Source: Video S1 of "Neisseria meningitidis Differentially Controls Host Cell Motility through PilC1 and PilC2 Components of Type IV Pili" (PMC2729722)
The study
The authors infect cultured human cells with meningococci that make only one of two related pilus-associated proteins, PilC1 or PilC2, and compare the bacteria and the host cells.

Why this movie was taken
It is the PilC1 half of a pair; Video S2 is the PilC2 counterpart. The cells are ME180, a human cervix carcinoma epithelial line, seeded at 30-50% confluency. The strain, NmPilC1ind, lacks PilC2 and carries pilC1 under an IPTG-inducible promoter, with virtually no PilC made without IPTG. The same dish is filmed before infection, after bacteria are added (50 per cell, no IPTG), and after 1 mM IPTG is added, about 2 hours into infection. Single panel, greyscale transmitted light, 40x objective, no fluorescent marker. Images were taken every 30 s. Printed labels name the phase, e.g. "before infection (30min)" and "IPTG added (60min)"; whether the minutes are phase durations or a clock is not stated. No scale bar is visible in the frames supplied.

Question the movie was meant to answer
How do the bacteria and the ME180 cells behave in each phase, and does anything differ between phases?

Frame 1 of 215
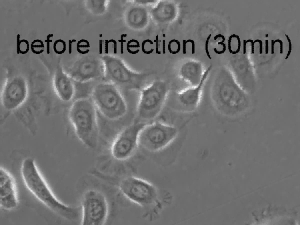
The uninfected ME180 cells are attached and spread as a sparse epithelial culture, the baseline for everything that follows. Oval nuclei with distinct nucleoli sit in the thick cell bodies, and thin lamellae reach over the open substrate. Several cells touch in a loose central island, while an elongated cell and others at its margins are more isolated. One cell below the island extends a ruffled or finger-like edge, probably actin-driven protrusion, though a single frame cannot show whether it is advancing or retracting. The rounder, bright-rimmed cells are thicker or less firmly spread; nothing here identifies them as mitotic or dying.

The other partner, *Neisseria meningitidis*, has not been added. From other work, its type IV pili are fibres that extend and are pulled back by the PilT motor, driving twitching, clumping and attachment to host cells. PilC proteins support piliation, apparently by opposing retraction, and contribute to adhesion. Without IPTG, this strain should have almost no PilC and so few pili and little pilus-mediated binding; IPTG should then supply PilC1 alone. The comparison therefore asks whether restoring PilC1 changes bacterial behaviour and whether the host cells' shape or movement responds, beyond any effect of simply having bacteria present.

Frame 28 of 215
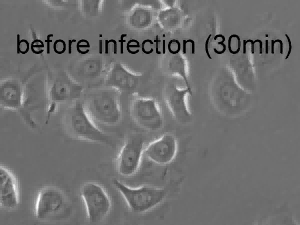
Before any bacteria are present, the ME180 cells are already motile and remodelling, so shape change alone cannot later be taken as a response to infection. The elongated cell at the island's margin draws in its long body, gradually at first, then shortens sharply late in the interval into a compact cell. The central cell tapers toward its neighbour, then loses that extension and ends rounder and more separate. On the island's outer flank, broad lamellae give way to narrow strands and concave edges, as expected if they withdraw between remaining adhesions. The ruffled edge noted earlier soon smooths, and that cell becomes drawn out, trailing a process that later shortens.

Actomyosin contraction and adhesion turnover probably drive these changes. Behaviour is uneven: the lower pair stays in contact although one member rounds, while the large flat cell barely moves. Some retraction could also reflect handling or medium change, which this phase cannot exclude.

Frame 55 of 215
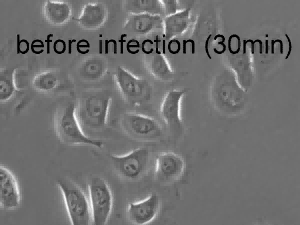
The uninfected ME180 cells keep crawling and exchanging contacts, and the central island loosens further without bacteria. The lower pair, in contact until now, thins its junction and then parts, leaving open substrate between the two cells. At the island's outer flank, two cells joined by a thin strand pull apart midway through the interval. The upper one draws in its remnant and the lower one later broadens, probably as actomyosin tension outlasts the adhesions at the contact.

Several cells look polarised. One quickly draws in its stubby process, then shifts outward as a compact oval, while its crescent-shaped neighbour moves away from its own narrowing tail, as expected when rear adhesions lag behind an advancing lamella. Not all movement is dispersal: two cells below the island lengthen and come to lie side by side. The large flat cell stays put, so this is not whole-field drift. Separation and rounding are therefore baseline behaviours, and infection would have to change their extent or rate.

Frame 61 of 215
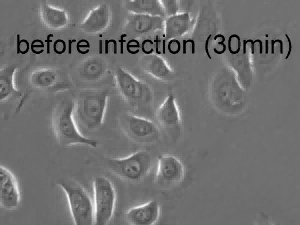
The uninfected ME180 cells keep redistributing tension and adhesion to the last, completing the baseline without any abrupt change. Over these three minutes or so the crescent-shaped cell is the most active: its broad trailing end, held at two corners, gathers into a single point while the base stays wide, turning the cell wedge-shaped. The corners shift progressively over several frames, which suggests that one rear adhesion gave way and actomyosin tension then pulled the edge toward the remaining one.

Other cells make smaller adjustments. The long-tailed cell shortens its tail slightly, and the small oval cell at the island's outer flank is left with a narrow strand on its inner side, probably a thinning lamella. The cell below the island stretches its pointed end a little further, while its nucleus stays intact and its rounded neighbour stays attached. The large flat cell remains quiet. No bacteria are recognisable, so this is still host motility alone.

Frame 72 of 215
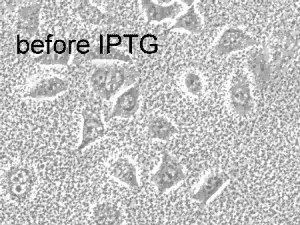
The meningococci are now in the dish, and without IPTG they lie as a dense, fairly even layer of fine grains over the open substrate between the ME180 cells. No large clumps or bare cleared patches stand out, and the host bodies look much less covered than the substrate. That is what nearly pilus-less bacteria should do: with almost no PilC, retraction probably leaves few fibres to pull them together or tether them to cells. Stronger contrast also exaggerates the grain, so this is not a count, and one frame cannot separate loose settling from attachment or reveal any jiggling or twitching.

The host cells remain attached, some angular or spindle-shaped, others compact, with nuclei and nucleoli still visible in several, so there is no sign of mass rounding or lysis. Their arrangement has changed across the break in filming, and I cannot match individuals securely. Migration, handling or a shifted field could explain that, so it is not evidence of an infection response.

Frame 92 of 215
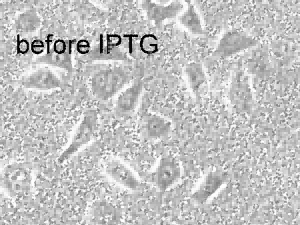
With bacteria present but no IPTG, the ME180 cells keep reshaping, but most travel less than they did before infection. Over nine minutes a typical nucleus shifts about 3 pixels, roughly a tenth of a cell width, against about 7 before infection, although the ranges overlap. The triangular cell left of centre changes most: its pointed end pushes outward while a thin, concave-edged lamella on the opposite flank collapses midway through the interval, leaving a short stub that is then absorbed into a slim spindle. Adhesions on that flank probably let go, so that actomyosin tension drew the edge in along the cell's long axis. The small, rounded isolated cell gradually lengthens and becomes angular, so rounding there was reversible. The cell below the spindle also narrows. Nothing suggests mass rounding, detachment or lysis.

The slower travel precedes any PilC1 induction, so time, crowding by bacteria or handling could explain it. The meningococci form no convincing aggregates, as expected with little PilC. Their fine grain fades and returns while the substrate keeps the same overall brightness, so compression is erasing detail and this is not clearance; bacterial motion or attachment cannot be judged.

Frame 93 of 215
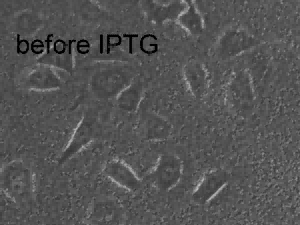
The ME180 cells and meningococci make no recognisable biological move in this 30-second step. Each host cell keeps its place, outline and neighbours, including the slim spindle, the pair at the lower centre and the contacting group at the top edge. The whole field darkens and loses contrast at once, host cells and substrate alike, which points to exposure or processing, not a response of either partner.

The bacterial grain is weaker, especially around the cells on the left, but persists over open substrate at the lower right. Bacteria could not plausibly leave so selectively in one frame, so this is not detachment or killing, and still no aggregates stand out, as expected with little PilC.

The softer contrast does reveal a thin, arched margin outside the thick body of the cell at the upper left, probably a lamella. Some cells may therefore be more spread than their compact outlines suggested, so apparent narrowing or rounding in the high-contrast frames deserves caution.

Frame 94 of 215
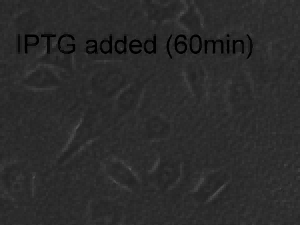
IPTG is now in the dish, so this frame works as the starting point for induction, before any expected effect. Filmed every 30 s, the remaining frames span about 60 minutes, so "60min" most likely gives the phase's length. PilC1 still has to be transcribed, translated and exported to the cell surface before pili can accumulate, which probably takes many minutes.

The ME180 cells are essentially where they were, including the slim spindle, the lower central pair and the contacting group at the top edge. Unlike at infection, individual cells can therefore be followed across the break, and any pause in filming was probably short. The cell at the upper left looks slightly more pointed, and one at the upper right more tapered, but both are within the baseline range.

The meningococci show no aggregates. Their grain has almost vanished in this dim, smoothed image, so attachment, loss or clumping cannot be judged.

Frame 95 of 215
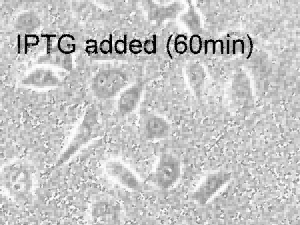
The meningococci are still spread over the substrate between the ME180 cells, now clearly resolved as fine grains, dense around the lower cells and sparser among the upper central ones. Their return within 30 seconds, as contrast recovers across the whole field, means the earlier near-disappearance was an imaging effect and not loss of bacteria. A few grains lie close together, but no sizeable aggregates or cleared patches stand out. This is therefore a better starting point for induction than the dim frame: half a minute is too short for PilC1 to be made, exported and to support new pili.

The host cells make no clear move. The slim spindle, the lower central pair and the contacting group at the top edge keep their positions and outlines, so neither IPTG nor its addition has caused abrupt rounding or retraction. Some grains overlap cell bodies, but they could be bacteria or internal granules, so attachment remains unresolved.

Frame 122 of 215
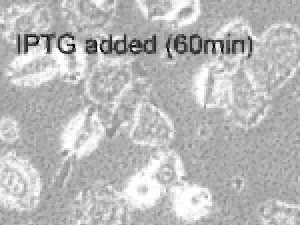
The meningococci become adhesive, drawing out of their even layer into clumps and onto the ME180 cells. The layer is still continuous at 5 minutes after IPTG, breaks into patches from about 5.5, and by 10 has left much of the substrate darker and clearer. Compression alone would blur grain without moving it into patches. One aggregate rounds up on bare substrate to about a cell's width, drifts and merges with the right-hand group by about 10.5 minutes; the cell near the bottom disappears under a granular mound wider than itself. PilC1 probably lets pili persist, so that their extension and retraction pull bacteria together and onto host surfaces, though neither PilC1 nor pili are seen. Without a restored bacterial layer the granular margins at the upper right stand out, probably bacteria over flat lamellae.

Two lower cells round up into bright spheres within about 30 seconds each, first the right-hand one at 9.5 minutes, then its neighbour at 10, and the coated spindle shortens and thickens, leaving thin strands behind. Contraction with loss of adhesion fits best, perhaps triggered by the attaching bacteria, but mitosis or injury remains possible. Other cells stay spread, so the response is not uniform, and some rounding also occurred before infection.

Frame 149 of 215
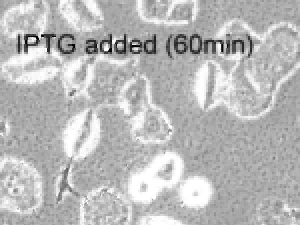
The meningococci stay gathered and continue to dock over the next 13.5 minutes. A round aggregate beside the left-edge cell moves down, touches it at about 15 minutes after IPTG and fuses with its granular coat within half a minute, so clumps can still be captured by a host. Granules stud the triangular cell, the cell near the bottom and the right-hand group. Gathering is incomplete: when fine detail returns, single dark grains dot the substrate, sparser than the packed layer before IPTG. Two smaller clumps shift over open substrate and are gone by about 23 minutes; their fate is unclear.

The ME180 response stays uneven. The third cell of the lower trio draws in its corners and partly rounds by about 20 minutes, while the first two remain spherical and undivided. A cell beside the upper-left one rounds brightly, then lengthens again, so rounding can reverse. Lost adhesion and contraction fit better than mitosis, though bacteria are not shown to be the cause. The small central cell withdraws its pointed tail and becomes a compact oval against the triangular cell. The spindle's trailing process narrows into a dark fork, probably still anchored at its tips. The right-hand group instead stays broad, its lower margin smoothing into a wide arc under a bacterial coat, so adhesion is not failing everywhere.

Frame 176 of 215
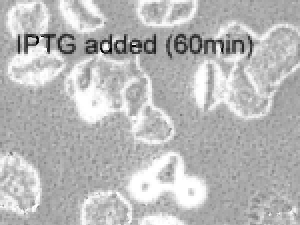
The ME180 cells now barely travel, except for the spindle, which gives up adhesion abruptly. Within two minutes or so its forked tail vanishes and the body springs into a sphere, which then moves up against the flat cell ahead by about 33 minutes after IPTG and stays there. The tail's tips probably let go under actomyosin tension, letting the contact in front reel the body in. Such speed fits recoil better than mitotic rounding, though injury remains possible.

In the lower trio, the right-hand sphere closes on its neighbours until they touch, so these cells still hold contacts and shift. The upper member regains a wedge shape, so its rounding was incomplete. Milder retraction continues elsewhere: the right-hand group's smooth arc becomes angular and indented. Most nuclei otherwise keep their places.

The meningococci do not re-form their dense layer. Granular coats persist on the ME180 cells, and grains thicken around the lower-right patch, probably bacteria on a flat cell, while scattered single grains remain on the substrate. Binding therefore outlasts the first gathering, but bacteria causing the retraction remains unproven.

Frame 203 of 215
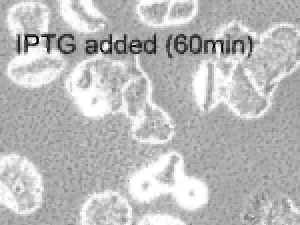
The meningococci remain divided between coats on the ME180 cells and a thin scatter on the substrate, about 52 minutes after IPTG. When detail briefly sharpens in this interval, the scattered grains are mostly single or closely paired and sparser than the packed layer before IPTG. The open substrate also stays darker than it was under that layer, so the early gathering has not reversed. Grains cover the right-hand group and the cell near the bottom densely, as expected if PilC1-dependent adhesion is sustained, although single attached bacteria cannot be told from internal granules. The coats neither spread visibly nor shed, and no large free aggregate forms, so most of the gathering was over well before this interval.

The ME180 cells are quieter than before. The lower trio stays joined while its upper wedge narrows to a hooked strip, probably by slow contraction, and the former spindle tucks slightly further into its neighbour. The flat lower-right cell shows radial streaks, perhaps edge folds or retraction fibres. The hosts otherwise hold their places, so bacterial coating here goes with little crawling, but the cause of either the stillness or the earlier rounding is unproven.

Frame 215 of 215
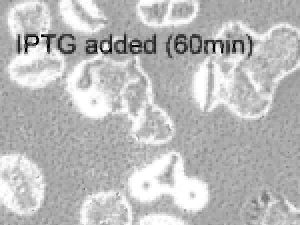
The ME180 cells have largely settled: over these last six minutes, to about an hour after IPTG, none rounds up, recoils or detaches. The two bright spheres of the lower trio and the former spindle stay compact, so their adhesion loss is neither reversing nor spreading. They also neither divide nor lyse, which makes mitosis or rapid death a poorer explanation than contraction. In the right-hand group, the sharp notch where two flat cells meet opens into a smoother curve while the contact holds, probably through slow edge tension. At the lower right, the flat cell's radial streaks are still there about halfway through, now fewer and thicker, so its edge folds or retraction fibres are probably merging.

The meningococci keep the same split, with dense granular coats on several hosts and single grains scattered over the substrate. Two things set this phase apart: the bacteria gathered onto the ME180 cells soon after IPTG, and the hosts now hardly change position. The first fits PilC1-dependent adhesion. The second could be a response to it, but the cells were already travelling less before IPTG, so without a matched control time, infection and PilC1 cannot be separated.

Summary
ME180 cells move by extending lamellae, turning over adhesions and contracting with actomyosin. Over 30 uninfected minutes (frames 1-61) they crawl, trade contacts and break up the central island. Bacteria are present by frame 72. Over about 10 filmed minutes without IPTG, the meningococci stay an even layer, as expected with little PilC, and the hosts reshape but travel less.

After IPTG (frames 94-215, about 60 min) the layer breaks up from about 5.5 minutes. By about 10 the bacteria have gathered into clumps and onto ME180 cells, and two free aggregates merge with hosts at about 10.5 and 15.5 minutes. Coats persist to the end, with sparse single bacteria left on the substrate. Two lower cells round abruptly at 9.5-10 minutes, and a third partly by 20. At about 28.5 minutes the spindle's tail lets go and its body recoils against a neighbour. The last six minutes are quiet.

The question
The bacteria clearly differ between phases: dispersed before IPTG, clumped and host-attached after it. This fits PilC1 restoring functional pili, though neither is seen directly. In the PilC2 counterpart (Video S2) bacteria also gather only after IPTG, but later (about 11-20 minutes) and largely into big free aggregates, leaving most hosts bare.

The hosts nearly stop travelling. A typical nucleus ends about 20 pixels away (two thirds of a cell width) after 30 uninfected minutes, but only about 5 over the last 33 minutes. Motion after bacterial gathering is mainly local retraction, rounding and one recoil. PilC1-dependent adhesion could restrain the cells, but the slowing begins before IPTG. Hosts in Video S2 also move less late on, from a slower start, so these two fields cannot assign it to PilC1. Twitching is unresolved.

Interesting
1. Bacteria seem to gather by condensation: an even layer shrinks into rounded aggregates that fuse with coated hosts, like droplets merging. I am confident of the gathering and two fusions; pilus retraction as the force is a guess. Fluorescent bacteria and an induced strain unable to retract pili would test it.

2. Coated cells stay together and in place. Bacteria bridging neighbours, stabilised junctions or weaker crawling could all explain it. Confidence in the stillness is high, in the cause low. Tracking many fields with IPTG-only, uninduced and PilC2 controls, with labelled E-cadherin, would separate these.

3. Two cells round within about 30 seconds each soon after bacteria gather, while coated neighbours stay flat. The timing suggests that attachment triggers contraction, but weak adhesion or injury remains possible. Fluorescent bacteria counted per cell, a viability dye, labelled paxillin and myosin inhibition would test it.

